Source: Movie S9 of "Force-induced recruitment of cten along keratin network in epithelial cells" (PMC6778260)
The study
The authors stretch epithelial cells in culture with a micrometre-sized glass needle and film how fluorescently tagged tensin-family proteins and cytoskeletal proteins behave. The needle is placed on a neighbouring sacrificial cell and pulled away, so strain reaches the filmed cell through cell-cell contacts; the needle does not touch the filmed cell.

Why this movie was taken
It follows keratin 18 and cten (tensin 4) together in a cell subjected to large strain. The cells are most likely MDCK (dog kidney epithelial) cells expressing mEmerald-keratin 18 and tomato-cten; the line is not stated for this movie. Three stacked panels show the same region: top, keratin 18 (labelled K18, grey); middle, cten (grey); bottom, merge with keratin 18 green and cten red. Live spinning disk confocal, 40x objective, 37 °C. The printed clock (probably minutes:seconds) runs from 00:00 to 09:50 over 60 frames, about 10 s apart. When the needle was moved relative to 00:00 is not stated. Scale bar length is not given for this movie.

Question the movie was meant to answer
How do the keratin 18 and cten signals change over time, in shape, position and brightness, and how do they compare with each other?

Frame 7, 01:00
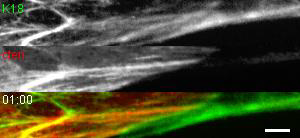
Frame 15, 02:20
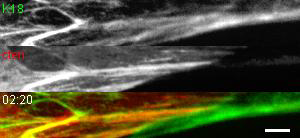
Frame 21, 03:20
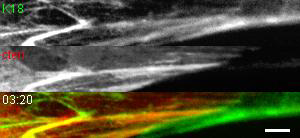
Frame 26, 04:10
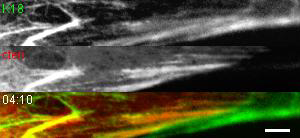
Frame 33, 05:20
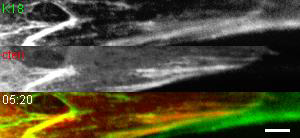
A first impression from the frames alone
Keratin 18 thins at the future break more than a minute before the cten strand there dims. Seen: keratin just ahead of the nuclear tip is already weak by 02:20, while the cten strand crossing the same place stays bright and continuous until about 03:20 and is parted by 03:50. Inference: local keratin depletion marks the weak point, or cten rides on another element (probably actin) that carries the load until it fails. Either way, cten does not simply report keratin amount before failure. One event cannot separate cause from coincidence, and keratin could be leaving the focal plane.

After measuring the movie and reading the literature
Keratin and cten fail together at one tear
In the one tear filmed (1 of 1), the keratin at the break was relatively dim from the start and may have faded slightly, but most of it disappeared within about 10 seconds of its partner protein cten rather than a minute earlier.

What could not be tested comes first. There is one tear in one cell, with no actin channel and no z-stack, so neither the cause of the break nor any rule about where breaks fall can be tested. The test that could be run, the order of the two signals, came out against the first reader's timing.

The still-frame impression is understandable. At 02:20 the spot ahead of the nuclear tip is darker in keratin 18 than both its neighbours while cten is continuous. Followed as moving material, the segment is relatively keratin-poor from the first frames. On the strand axis raw K18 is about 119 at the start and 115 +/- 3 over frames 11-18; cten is about 197, then 204. Both collapse from frames 19-20 and are half lost at frames 22.25 (K18) and 21.95 (cten). Across 360 settings the difference at the 75% level is -0.6 to +1.1 frames of 10 s, and an artificial six-frame lead was recovered. Background subtraction keeps the half-loss times within 0.6 frame.

Some measurements point the other way. A 5-px ROI shows a significant 9% K18 fall before failure and a 9-px band about 25%, with cten flat. Two of three background subtractions give a 4-21% K18 fall; the third gives a rise. The first 10% of loss cannot be ordered. A small early keratin loss on the strand therefore remains open; loss of most keratin a minute early does not.

Two changes probably create the impression. Downstream keratin brightens, so the gap looks thinner by contrast. And keratin beside the strand, where cten is near cytoplasmic level, halves from 93 to 46 by frame 18. Whether it moved, left focus or was lost is unknown.

That another element carries cten is not needed here: keratin stays on the strand until cten goes, and both stubs recoil together. The paper argues against actin for interior fibres using F-tractin, cytochalasin D and keratin 8-deficient cells. That cten is not a readout of keratin amount is already implied by its force-dependent recruitment. A keratin minimum is not a clear predictor: at frame 15 the gap is the deepest of three minima, but the other two did not break, and the deepest at frame 1 was elsewhere.

The paper already reports the tear, without this timing; both figures were opened and neither plots it. None of five other movies showed a comparable tear in the frames viewed. Among opened papers the source is nearest; others concern keratin redistribution or tissue rupture. Low interest.

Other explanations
1. Partial keratin depletion on the strand before cten loss. For: 5-px and 9-px ROIs, and two of three backgrounds, show a K18 fall with little cten change. Against: the 3-px ROI has no significant trend, the third background gives a rise, and wider ROIs take in neighbouring keratin. Probability of a small real fall (up to about 20%) 0.35; of most K18 going a minute early 0.04. It is compatible with joint final failure.
2. Cten rides on actin or another element. For: actin is not imaged in this movie, and peripheral actin overlaps cten in sm04. Against: interior cten fibres lack matching actin, form in cytochalasin D and are reduced (not abolished) in K8-deficient cells; K18 stays on the strand until cten goes. Probability 0.07.
3. Keratin leaves the focal plane. It fits the loss beside the strand; it fits the joint in-plane recoil poorly. No z-stack exists. Probability 0.2 for the side loss, 0.05 for the tear.
4. A K18 minimum determines where the break falls. For: the gap is the deepest minimum at frame 15 (114 versus 122 and 122) and frame 18 (111 versus 127 and 119). Against: those others (2 of 3 minima at frame 15) did not break, one has a lower K18/cten ratio (0.55 versus 0.58), and the deepest frame-1 minimum (103, x=100) was elsewhere. Probability 0.2.

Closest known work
Nearest: PMC6778260 (source, opened): same movie, same tear, same labels. Left as new is only the local timing of one event, which is a null for a one-minute lead.
PMC13558057 (opened, passages): stretched epithelia show keratin depletion at tricellular junctions, then bundling and nuclear uncaging; similar redistribution under stretch, no cten or single-strand tear in the passages read.
PMC11525174 (opened, passages): MDCK monolayers, keratin carries load at high strain; tissue rupture rather than strand rupture.
PMC3283645 (opened, passages): no keratin bundle rupture at 133% strain.
PMC3749209 (not opened; abstract opening): local thinning of actin stress fibres at strain sites; analogous, different filament.

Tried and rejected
Tests the claim needs but that cannot be run here: many tears scored against earlier K18 minima, three-colour imaging with actin, z-stacks, and tears with K18 depleted.
Run: timing over 360 settings with a 6-frame positive control; it came out against a one-minute lead. Background-subtracted timing; final loss still joint, but two of three backgrounds leave a 4-21% earlier K18 fall. Minimum as predictor; inconclusive.
Set aside: the dynamic-path ridge, which left the strand after the break; fixed-position minima, which mix motion with intensity (replaced by tracking); sm07 K18-cten correlation along the strand, r 0.28-0.73, because traces are partly saturated and paths wander.

